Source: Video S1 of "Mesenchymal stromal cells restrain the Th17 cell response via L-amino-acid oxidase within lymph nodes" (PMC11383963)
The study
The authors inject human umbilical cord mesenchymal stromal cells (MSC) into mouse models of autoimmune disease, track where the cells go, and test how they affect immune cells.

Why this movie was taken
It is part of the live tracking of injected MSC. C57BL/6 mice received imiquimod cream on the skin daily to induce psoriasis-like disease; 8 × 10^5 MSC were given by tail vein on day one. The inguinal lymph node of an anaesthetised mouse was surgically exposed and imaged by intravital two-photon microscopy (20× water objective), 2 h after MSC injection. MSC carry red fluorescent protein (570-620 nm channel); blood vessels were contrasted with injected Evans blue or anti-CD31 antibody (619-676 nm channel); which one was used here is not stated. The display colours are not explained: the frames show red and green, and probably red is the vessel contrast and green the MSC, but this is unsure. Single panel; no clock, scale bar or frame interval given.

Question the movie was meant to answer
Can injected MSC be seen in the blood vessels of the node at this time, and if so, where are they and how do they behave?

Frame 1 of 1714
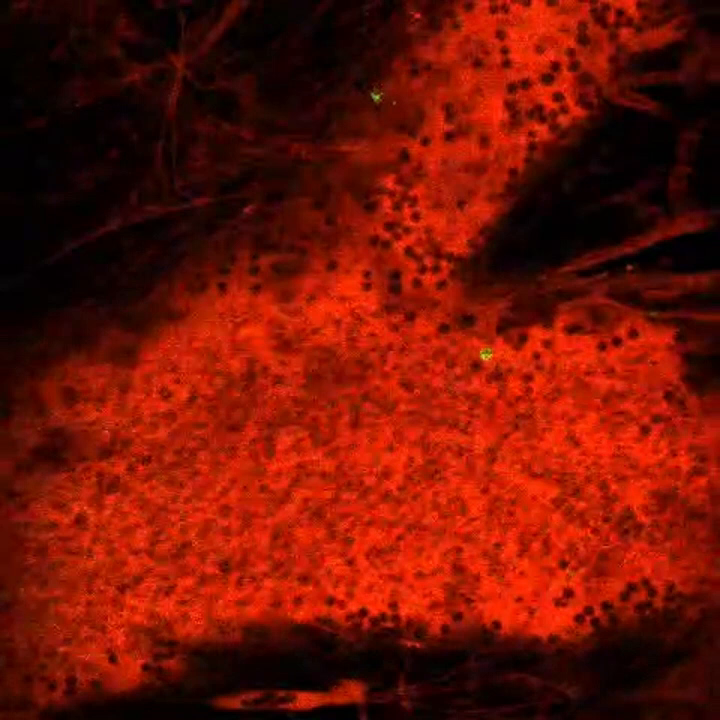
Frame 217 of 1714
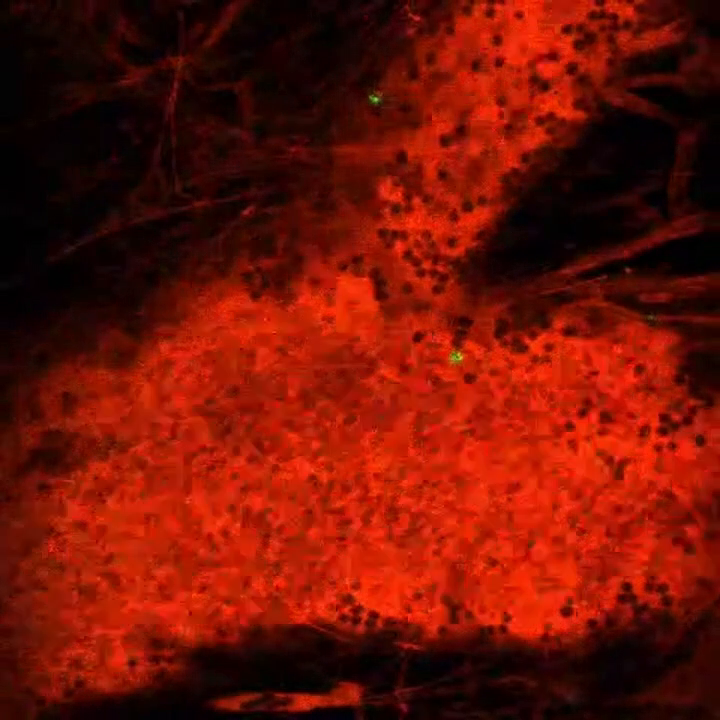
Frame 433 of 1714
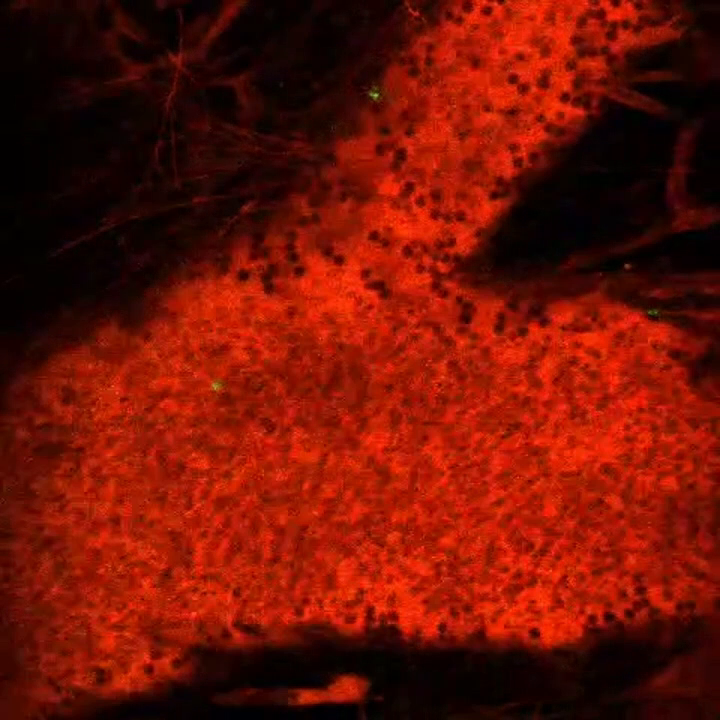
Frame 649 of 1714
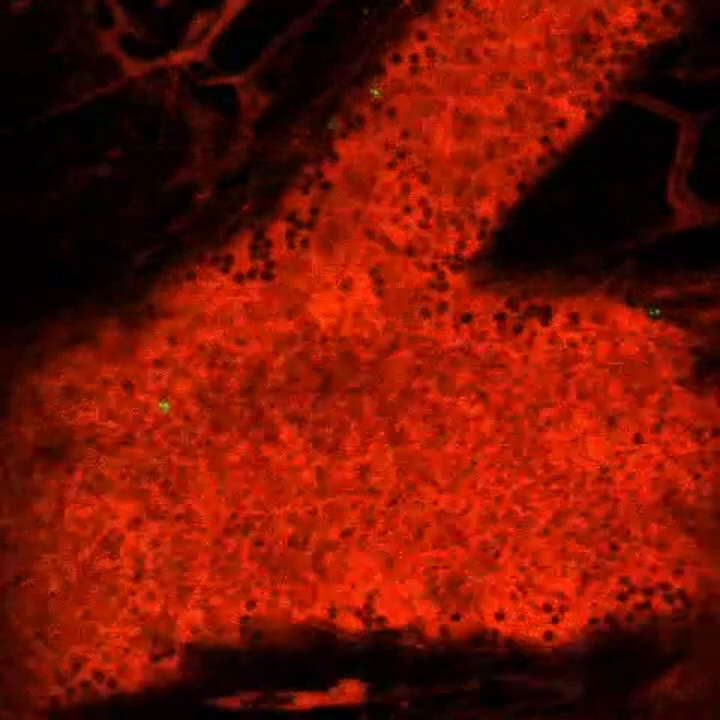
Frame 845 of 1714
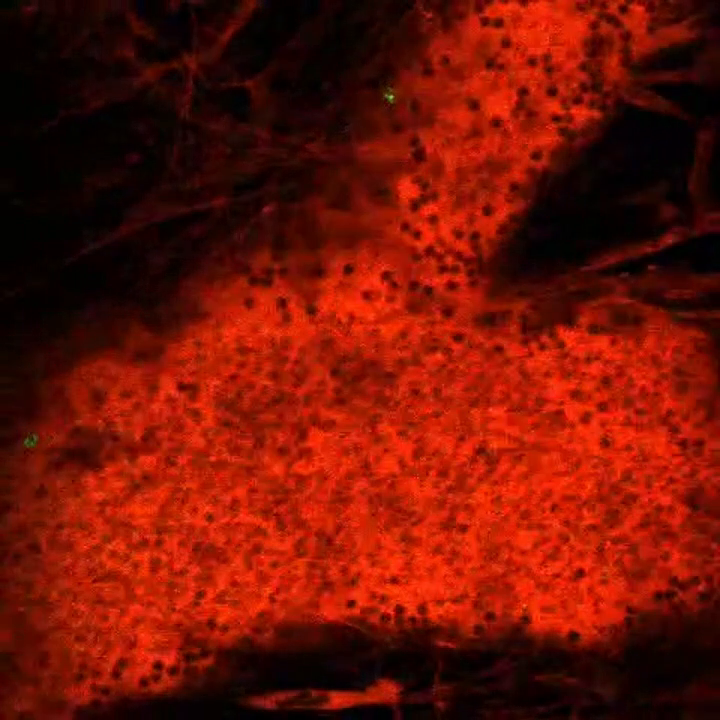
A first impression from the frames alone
The one long fast run occurs where the cell crosses the branch inflow. Frames: the body creeps below the crotch of the fork (1-293). It covers about seventeen of its own diameters at 313-373 and is slow again by 391-433, beyond the branch mouth. The fast stretch therefore roughly matches the region in front of the joining branch. Established: confluences have low-shear zones near the apex and altered wall shear where streams merge. Inference: vessel geometry, not a change in the cell, may switch it from creeping to fast rolling, because bonds hold in sheltered flow and fail under the branch stream. There is only one crossing, so chance is possible.

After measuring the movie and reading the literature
Cells break into a run below the fork
In one lymph-node vein, a fluorescent body taken to be an injected stromal cell moved about 30 times faster while passing a side branch, and 5 of 7 of the mouse's own white cells tracked past the same spot also more than doubled their speed, so the place probably matters more than the cell, but blood flow was not measured.

What cannot be tested comes first. Whether the branch stream drives the run needs a flow map, more green cells and other junctions. The movie shows one green body, one crossing and one confluence in one mouse, and the other two movies have no time axis.

The fast run itself is real. The green body creeps 37 px in 310 frames (0.125 px per frame), crosses about 205 px between frames 313 and 367 at about 3.7 px per frame, then drops to about 0.4. A static spot and the dark cells beside it stay put as it leaves, so this is not drift or a splice. The stretch lies in front of the branch mouth.

The wording needs two corrections. A second, slower run begins at frame 770 (1.23 px per frame), where no branch is visible. And the first run is two bursts about one focus cycle apart; steps were fastest early in a cycle that is probably breathing, but only two cycles are covered.

The blood label leaves white cells as dark discs, so I asked what they do at the same place. One stood still at x=442 in frames 448-463 and then ran, plainly visible frame by frame. In an unbiased count, 7 of 7 tracks were faster after crossing x=420 and 5 of 7 more than doubled; at x=410 it was 4 of 5. At lines with no branch, 44 of 181 crossings doubled. That is an excess (p about 0.01), but I chose the line after looking, and one of the five has a doubtful fit. At x=440 only 2 of 5 doubled, no better than shuffled images, and about 70% of control crossings were also 'faster after'. White cells ran more slowly than the green body, and one stalled at the site without crossing.

So the count supports, modestly, a site where wall cells let go, shared by host cells and the green body (65%). It argues against a change in the stromal cell alone. The cause is untested: branch inflow (40%), a less sticky wall, or a deeper roof. A computed model of a curved vessel even has an adhering cell slow in high shear (PMC11163055).

The body is white-cell sized, so calling it a whole stromal cell is unproven.

The paper reports no motion in the text passages, Figs 1 and 2 or supplement legends I read. Geometry-dependent white-cell adhesion in venules is known (PMC6008471). What remains new is a modest live example at one lymph-node confluence.

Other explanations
1. Random stop-go rolling that happened to fall here (about 20%). For: 44 of 181 control crossings also double; second run elsewhere; line chosen post hoc. Against: 5 of 7 at x=420, 4 of 5 at 410.

2. Change in the green cell alone (under 10% as sole cause). Against: unlabelled cells speed up there. For: the green run is 2-4 times faster than theirs and starts some 20-30 px sooner.

3. Pushed by a neighbour or triggered by breathing (about 15% as trigger). For: in the run, steps average 7-9 px per frame in the first 40% of the breathing cycle and about 1.5 in the last 40% (two cycles only); kymographs hint at a dark cell arriving at 295-310. Against: no clear contact in close-ups; no such phase pattern while creeping.

4. Movement, splice or focus artefact (under 3%). Against: the reference spot and adjacent cells stay put.

5. Two bodies joined by the tracker (under 5%). Against: one body of similar size and brightness through most images; it is hidden only in the short out-of-focus phases.

6. The green body is not a whole MSC: open. FWHM 9-11 px against mostly 9-15 (one 5.5) for dark cells; a static green spot lies outside the vessel. It affects the name, not the motion.

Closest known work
Nearest opened: PMC6008471 (passages): white-cell adhesion in venules depends on local geometry, peaking just after an expansion and falling along the channel. Same: fixed geometric sites govern wall cells. Differs: mostly in vitro adhesion counts, not a speed change at a confluence. What is left as new: live sight of one fluorescent body and several host cells changing speed near the same point at a lymph-node confluence.

PMC7933415 (passages): MSC in mouse lung vessels did not roll, moved at blood speed and jammed at bifurcations by size; it cites one study of MSC rolling on umbilical-vein endothelium. Differs: here a body creeps in a wide venule.

PMC11163055 (passages): computed tumour cell in a curved vessel; speed varies with local wall shear, but the adhering cell slows in the high-shear region. Same: position-dependent speed. Differs: opposite direction, computed, no confluence.

PMC6828708 (passages): stuck neutrophils disturb venular flow; concerns thrombosis.

Not opened, abstract openings only: PMC2636895 (stromal-cell trafficking model, P-selectin rolling); PMC9715433 (hot spots for lymphocyte transmigration in node venules). Seven searches found no direct match.

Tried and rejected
Flow or shear map: not possible, red cells move too fast for the frame rate. Registration after frame 835 was poor and needed correction from static spots, so speeds after 832 are qualitative. The first linker lost fast cells. The seeded tracker of a check only allowed leftward steps and could chase noise, so its low-contrast ends are not used; cell E from it (465 to 439, frames 610-637) is dropped from the count. It was replaced by an unbiased linker with shuffled and branch-free controls, which lowered confidence: 'faster after' is common everywhere, and lines at 440 and above show no excess. Fast cells lost by the linker in a check would be missed. Collision was looked for and not established. Brightness cycle is breathing-like, not a z-stack: 7.5 images per cycle. Absolute speed not given: no scale or clock.

